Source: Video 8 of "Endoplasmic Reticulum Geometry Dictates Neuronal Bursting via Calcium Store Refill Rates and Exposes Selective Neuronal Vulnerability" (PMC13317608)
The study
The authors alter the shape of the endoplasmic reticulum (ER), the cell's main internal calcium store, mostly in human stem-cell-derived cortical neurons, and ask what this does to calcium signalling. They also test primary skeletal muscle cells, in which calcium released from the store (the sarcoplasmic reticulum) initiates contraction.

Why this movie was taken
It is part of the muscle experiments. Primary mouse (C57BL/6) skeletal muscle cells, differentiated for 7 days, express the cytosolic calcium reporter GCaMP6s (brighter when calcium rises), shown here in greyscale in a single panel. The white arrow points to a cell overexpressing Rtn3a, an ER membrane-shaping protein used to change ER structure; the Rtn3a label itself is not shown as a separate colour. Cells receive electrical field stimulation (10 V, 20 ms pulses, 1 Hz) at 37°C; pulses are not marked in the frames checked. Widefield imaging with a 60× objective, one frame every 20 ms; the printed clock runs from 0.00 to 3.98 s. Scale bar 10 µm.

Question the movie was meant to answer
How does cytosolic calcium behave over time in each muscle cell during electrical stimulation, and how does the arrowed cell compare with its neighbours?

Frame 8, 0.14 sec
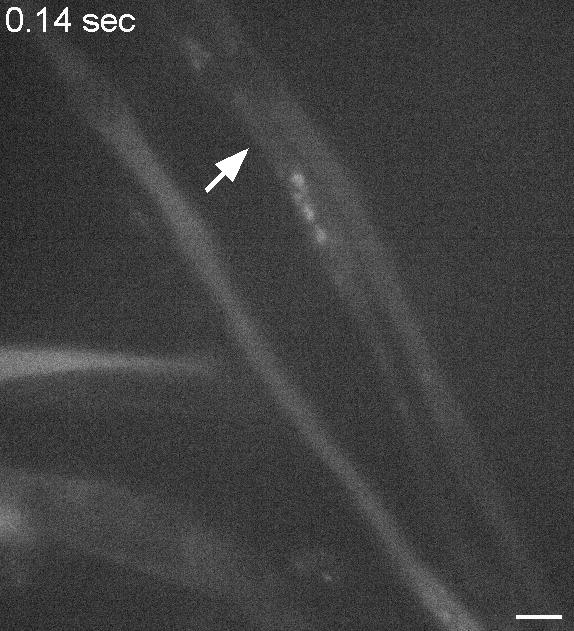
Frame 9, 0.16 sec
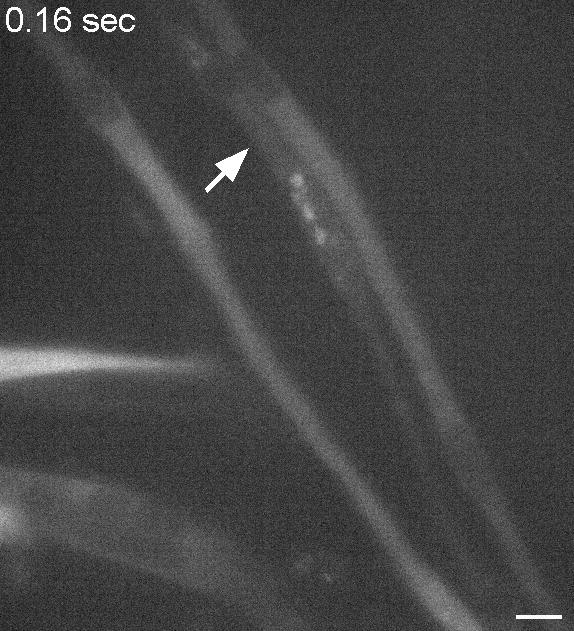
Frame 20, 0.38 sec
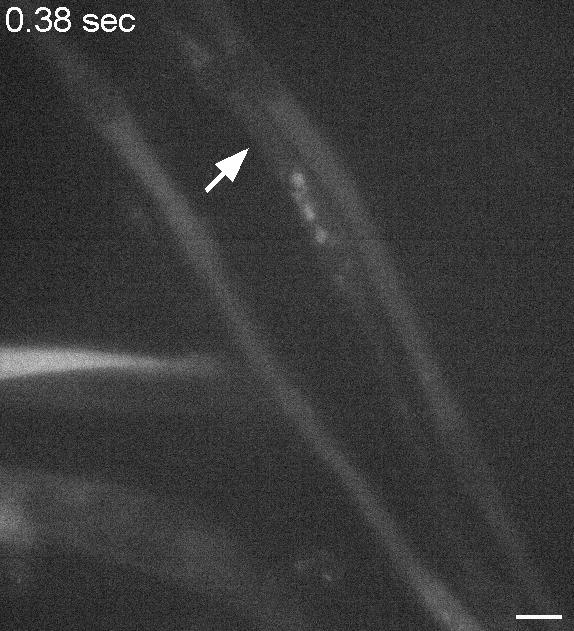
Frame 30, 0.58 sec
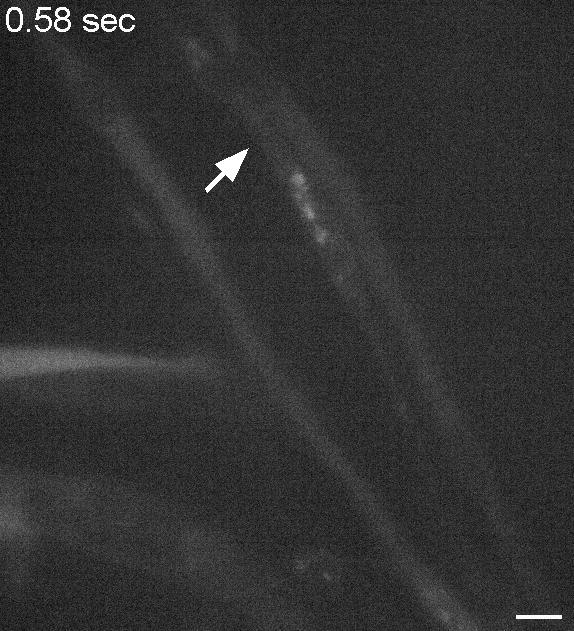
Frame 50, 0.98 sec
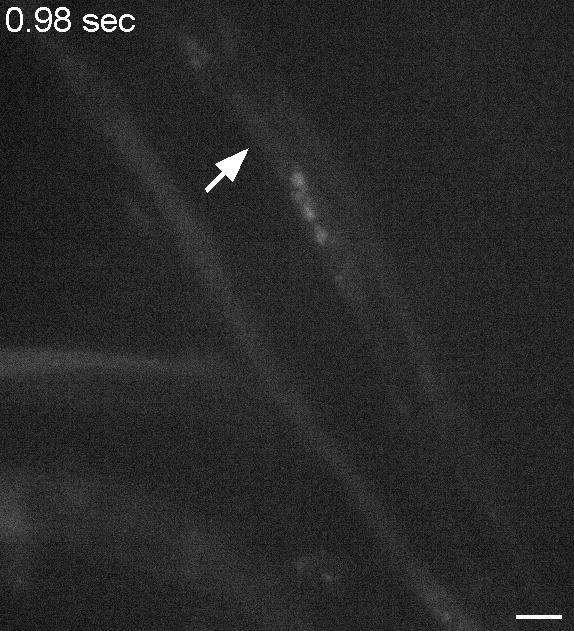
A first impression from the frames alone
The strip at the arrow tip gives a weak but prompt calcium rise beside a strongly responding band. At frames 139 and 183 the smooth band brightens strongly along its length, while the granule strip gains little and is separated from it by a darker line. The notes record the strip starting ahead of the band in every cycle, which light spilling from the band could not do. If the arrow marks the strip, the Rtn3a cell keeps its triggering but has a small release. That would fit a reduced releasable store or fewer coupled release sites better than failed excitation. Low reporter amount or a thin cell are equally open explanations, and it is not certain which strand is marked.

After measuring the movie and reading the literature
Rtn3a muscle cell still answers each pulse, weakly
In the single filmed muscle cell making extra Rtn3a, all five electrical pulses still give a small, prompt calcium rise instead of none, as the paper's own Figure 5C already shows and calls residual.

Muscle cells release stored calcium at each electrical pulse. The arrow marks a cell making extra Rtn3a, which breaks up the store's network. The first reader saw the strip at the arrow tip brighten only a little beside a strongly brightening band, and start first.

What cannot be tested comes first: there is one Rtn3a cell in one muscle movie, with no store-release test and no reporter control. Cause and mechanism stay open.

The strip is the Rtn3a cell. Figure 5C puts the red label on the strip (cell 2) and none on the band (cell 3). That settles the reader's main doubt.

The weak response is real, in 5 of 5 pulses. After local background subtraction the middle strip rises 8-10 grey levels, while the mirror position across the band gains 1.3-2.5. The strip has its own peak. Its relative rise (dF/F) is 0.63 in the middle and 0.98 lower down, against 3.0 and 2.7 in the band. Against a strong reading, this value changes five-fold along the one cell because static light swells the resting level, and a label-free fibre reaches only 1.52. The strip is the weakest identified cell, but not by a wide margin in its cleanest part.

The strip reaches half of its rise about 11 ms before the band, ahead in 12 of 12 blocks. That is half a frame; both begin in the same frame. The unlabelled left-hand cell leads by up to 10 ms, and a strand higher up, probably the same Rtn3a cell, hardly leads. So the lead argues against spill and failed excitation but says nothing specific about Rtn3a.

The interpretation is partly supported: kept triggering is seen; smaller release is likely but inferred. Small store, slow refill and fewer coupled release sites cannot be separated.

The paper already has the finding. The legend says 'residual calcium dynamics', although the Results say transients were 'abolished'. Its counts are 80% of controls and 27% of Rtn3a cells with release and uptake. The nearest independent paper opened is the small-ankyrin knockout, with less SR, smaller transients at 4 months but not at 10, and unchanged voltage dependence (PMC6651408).

One small addition remains. Background falls from 63 to 11 grey levels, so the response seems to fade. Corrected, it is level in the middle segment, but the lower segment falls 12% over the last four pulses. Neurons in Figure 4C decline. Five pulses, possibly filmed mid-train, cannot decide whether muscle does. A longer train from rest, with caffeine and label-matched controls, could.

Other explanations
1. Light spilling from the band is the whole signal: 0.03. AGAINST: mirror side gains 1.3-2.5 against 8-10 (middle); own peak with a dip; ahead of the band in 12 of 12 blocks. FOR: spill is about 40% of the raw rise in the granule segment.
2. Low reporter, thin cell or static light makes most of the deficit: 0.25. FOR: low segment F0 about 4.5 against 9; the five-fold spread of dF/F along one cell shows static light lowers it. AGAINST: dF/F should cancel reporter amount, yet is still 2.7 times lower in the cleanest segment.
3. Ordinary spread between young myotubes, not Rtn3a: 0.25. FOR: label-free fibres span 1.5-4.0; 20% of the paper's controls did not respond. AGAINST: the strip is the lowest of the identified cells.
4. The lead is a special property of a fragmented store: 0.07. AGAINST: cell 1 does the same at its lower end; the lead is below one 20 ms frame; it is weak in the upper strand.
5. Readout delay between camera rows makes the lead: 0.05. AGAINST: compared in the same rows, and band onset has no gradient (0.5, 0, 0.4 ms).
6. Failed excitation: 0.03. AGAINST: 5 of 5 responses, in the same first rising frame as the band.
Rivals 2 and 3 can act together, so these do not sum to one.

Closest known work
PMC13317608 (source; opened in passages): same cell and same residual response. Left as new: only the background- and spill-corrected size, half-rise timing and five-pulse constancy in this one cell.
PMC6651408 (opened in passages): nearest independent paper. Small ankyrin-1 knockout fibres have reduced SR volume, lower SR calcium content, smaller voltage-evoked calcium transients at 4 months (not different from controls at 10 months) and unchanged voltage dependence, read by its authors as a smaller store. Same kind of result: SR structure lost, triggering kept, release smaller. Differs in gene, adult fibres, voltage clamp and a direct store test.
PMC6876568 (not opened, search abstract): excess reticulon fragments the ER; no muscle calcium in the abstract shown.
PMC3534077 (not opened, search abstract): about 80% of C2C12 myotubes contract under 1 Hz pulses.
Four searches on reticulons with muscle calcium, ryanodine receptors or release showed no other reticulon-muscle calcium paper; openly licensed abstracts only.

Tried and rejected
Spill as the whole signal: rejected. A lead special to the Rtn3a cell: rejected, cell 1 shows it too and the upper strand hardly does. Faster decay in the strip: only in some segments, not claimed. Camera-row delay: no onset gradient along the band. Contraction of this cell: not separable from whole-field shift. Steady decline of the residual response: not seen in the middle segment, mixed in the lower one. Neuron Video 3 as a repeat: unsuitable. Not runnable: store release, reporter amount, more cells.

